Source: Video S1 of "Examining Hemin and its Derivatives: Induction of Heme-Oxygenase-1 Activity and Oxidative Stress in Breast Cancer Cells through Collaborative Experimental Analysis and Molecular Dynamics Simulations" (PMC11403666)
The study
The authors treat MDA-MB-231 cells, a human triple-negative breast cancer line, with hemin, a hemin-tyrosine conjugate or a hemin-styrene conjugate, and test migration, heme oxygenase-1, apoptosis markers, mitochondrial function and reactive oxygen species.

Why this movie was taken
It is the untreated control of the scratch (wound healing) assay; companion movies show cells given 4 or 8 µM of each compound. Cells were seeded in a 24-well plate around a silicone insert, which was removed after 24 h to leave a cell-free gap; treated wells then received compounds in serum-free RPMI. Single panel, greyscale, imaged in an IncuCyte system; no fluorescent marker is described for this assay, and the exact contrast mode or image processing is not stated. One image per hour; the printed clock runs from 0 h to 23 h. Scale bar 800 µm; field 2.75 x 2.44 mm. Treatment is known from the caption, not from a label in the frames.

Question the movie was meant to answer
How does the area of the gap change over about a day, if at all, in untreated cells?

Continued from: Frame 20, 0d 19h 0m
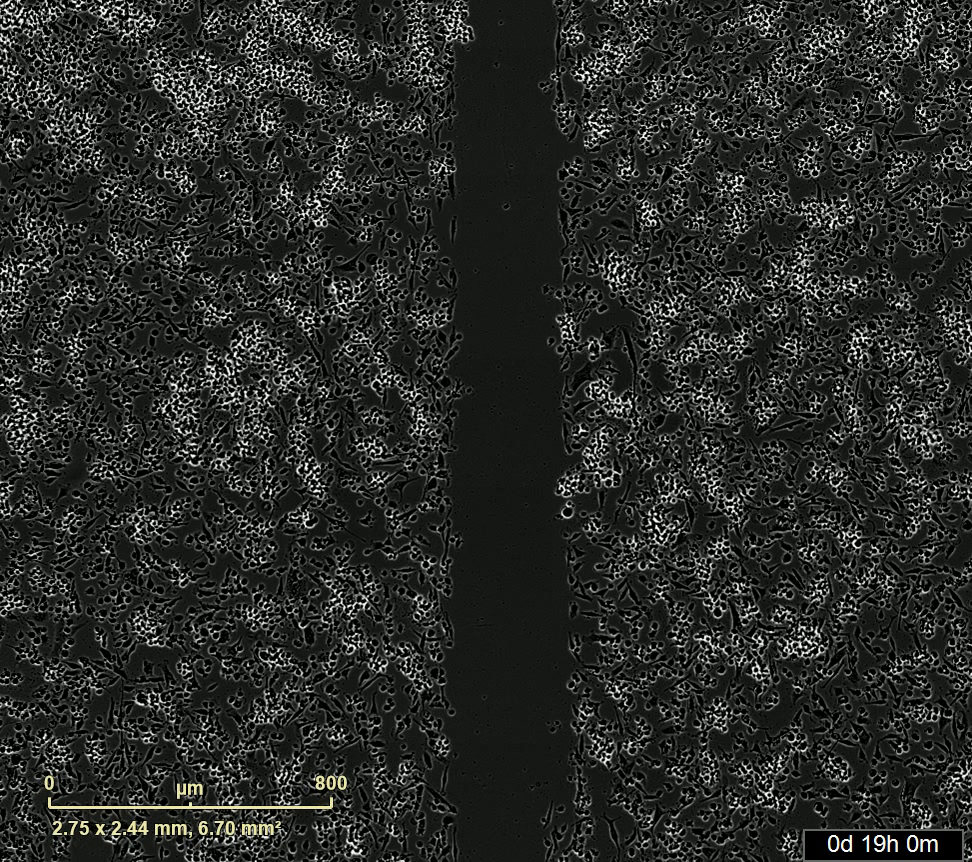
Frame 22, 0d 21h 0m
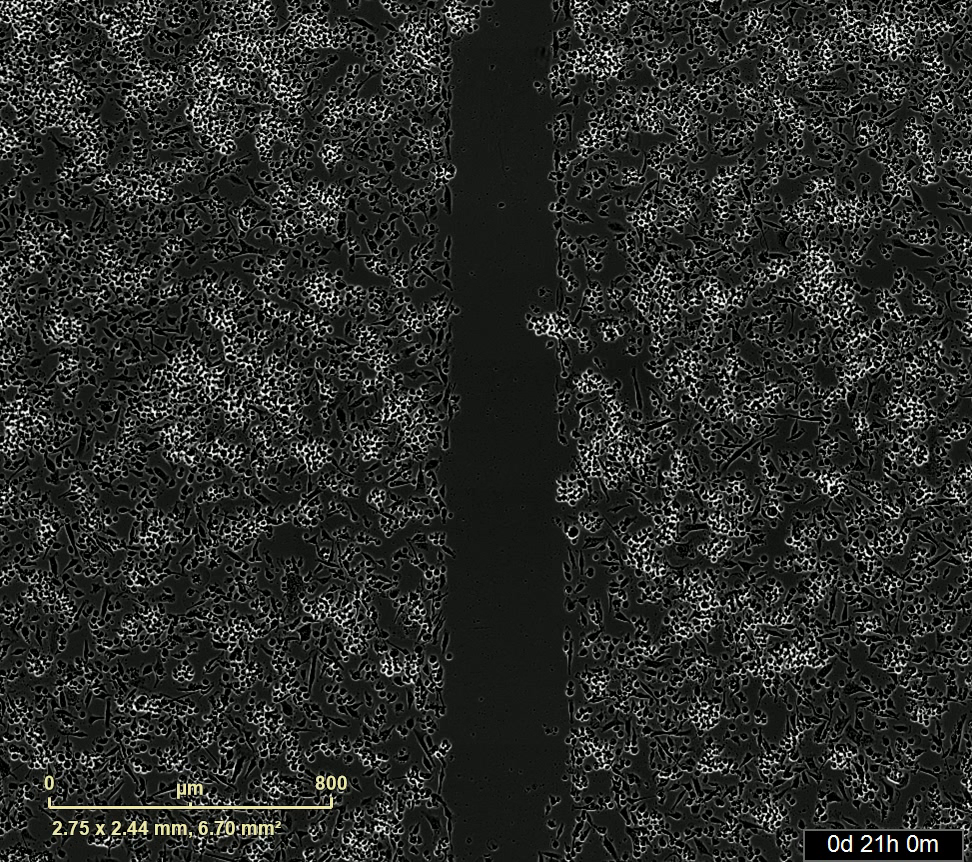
The attached front cells still do not advance, while loose cells now spill over both edges. Most of the gap stays about 280 to 330 µm wide, with slender cells still lying along its margins. At the front opposite the early-gaining one, a compact clump of rounded cells protrudes about 40 µm by 20 h and about 85 µm by 21 h, narrowing the gap there to near 200 µm. The earlier bulge on the other side also reaches further by 20 h, then changes little. Neither has spread leader cells visible, so sliding or pushing is likelier than collective crawling, although hourly images cannot exclude hidden attached cells.

If it is the same cell, the large round cell beside the front moves roughly 80 µm along the margin by 20 h, then partly returns by 21 h. That reversal fits a weakly held cell carried by local movement better than persistent migration. A gap-area measurement would count such displaced cells as closure.

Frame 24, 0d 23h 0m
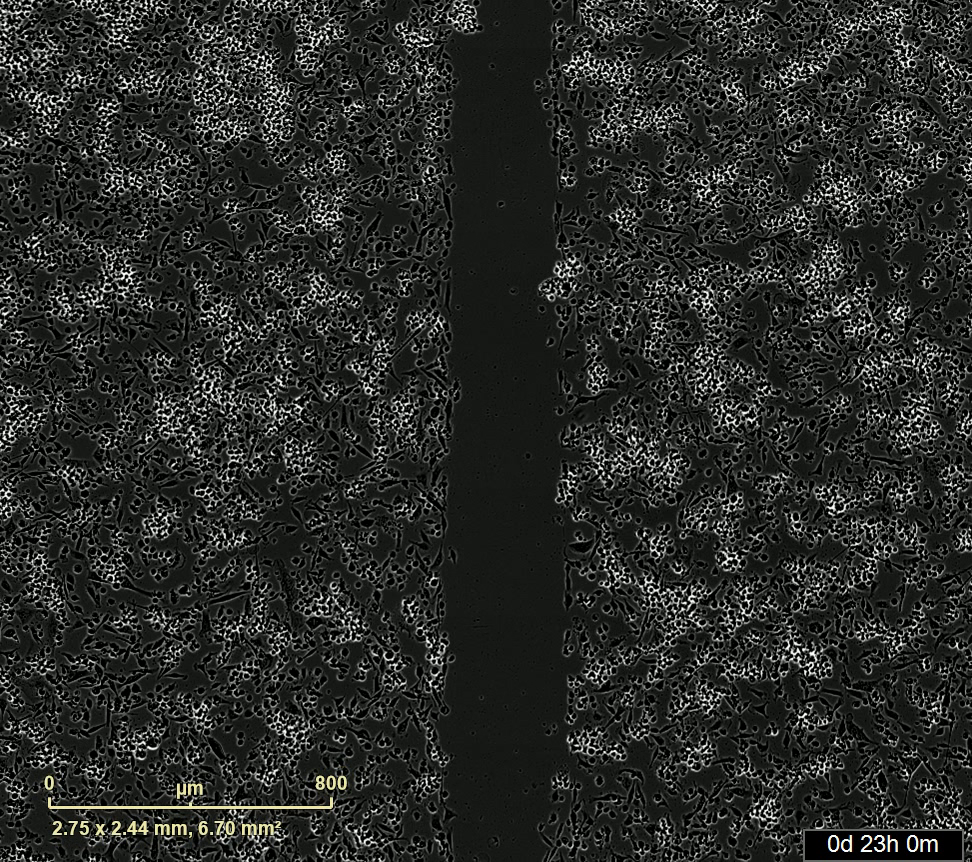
The attached front cells end the day almost where they stood two hours earlier, with most of the gap about 270 to 330 µm wide, while displaced clumps keep altering it locally. The clump on the early-gaining side shows best how loosely such cells are held: by 22 h it lies wholly beyond the front, with bare plastic between it and the sheet, narrowing the gap there to about 140 µm, and by 23 h it has moved back some 45 µm and meets the sheet again. No spread cells lead it. A two-cell body in the gap nearby at 22 h is gone an hour later. The clump beyond the opposite front no longer protrudes strongly by 22 h, and by 23 h a rounded clump sits about 100 µm further along that margin, projecting roughly 50 µm, although it may not be the same cells.

The large cell, rounded at 21 h, probably flattens at last. At 22 h a broad dark cell without the bright rounded rim lies in its place, and at 23 h one of flattened, crescent outline lies slightly further along; a neighbour could also have been exposed. It remains behind the margin, so spreading again does not bring entry into the gap.

Overall, the gap loses about a quarter of its area, three quarters or more of that by 11 h. Nearly all of it comes from one front, which advanced about 90 µm while the other stayed in place. Limited serum or a boundary on the plastic may restrict this baseline, and an inhibitor would have to show itself within that modest closure.

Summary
MDA-MB-231 cells usually close a gap by crawling individually: they extend actin protrusions, grip through integrins and pull up the rear by myosin contraction. Here one front did this briefly and the other hardly at all. At 0 h the fronts were about 350 to 450 µm apart; one was ragged, the other already had thin cells strung along a nearly straight line. The ragged front advanced about 7 µm an hour for 9 h, without a lag, as rounded cells spread and bays filled. It gained another 10 µm by 11 h, then nearly stopped, having itself become straight, with slender cells lying along it. The opposite front stayed in place throughout. Behind both, rounded cells gathered into tighter clumps while bare patches widened, and clumps shifted about a cell diameter an hour with little common direction. From 16 h, clumps at times bulged past the edges without visible leader cells and drew back; one lay wholly beyond its front at 22 h and rejoined the sheet by 23 h. Low serum or an edge left by the insert may explain the stop, but neither was tested here.

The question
The gap shrinks modestly and does not close: it loses about a quarter of its area over 23 h (23 to 29%, depending on how the edge is drawn), three quarters or more of that by 11 h. Nearly all the loss comes from one front, which moves about 90 µm; only about 15 µm of this falls after 11 h. The movie answers clearly that closure is slight and one-sided, but only partly how much reflects migration, since edge filling includes cells spreading and settling, and the clumps projecting from 16 h onward remove area without visible crawling. In another laboratory's scratch assay, with proliferation allowed for, only about 7% of the wound remained at 16 h in an MDA-MB-231 subline (PMC13607604), so this baseline is slow, though gap, medium and method differ. Five companion wells measured the same way ranged from slight widening to about half closed, so lower closure can be seen, but starting gaps differ and single fields give no measure of variation between wells. The control's serum is not stated.

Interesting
1. Both fronts come to lie on nearly straight lines with thin cells along them: one almost from the start, the other as it stops, when the scatter of its edge about a line falls from about 23 to 7 µm. At 7 to 9 h a broad cell, probably one and the same, reaches out and then lies along the margin. The insert may have left a matrix boundary or uncoated strip; cells on fibronectin lines avoid adhering across non-adhesive gaps (PMC7357833). The alignment is certain, the cause a guess. Staining for fibronectin, or coating the well evenly after lifting the insert, would test this.

2. Rounded clumps seem loosely held: one left its front and returned between 21 and 23 h, and at 15 h thinning clumps revealed a well-spread cell partly visible an hour before. Their mixed directions argue against a general current, so they may be nudged, pulled together or partly crawling. They could be surplus, poorly attached or dying cells; viability cannot be judged. Gentle washing, a live/dead dye and imaging every few minutes would separate these.

3. Cells spread well at 19 h just behind a stalled front, and a large rounded cell probably flattens there at 22 h, so spreading alone does not produce invasion; polarity, a migration cue or an adhesive surface ahead may be missing. Confidence is moderate, since shifting clumps change what is visible. Adding serum or EGF, tracking sparsely labelled nuclei and staining the Golgi for front-rear polarity would test this.

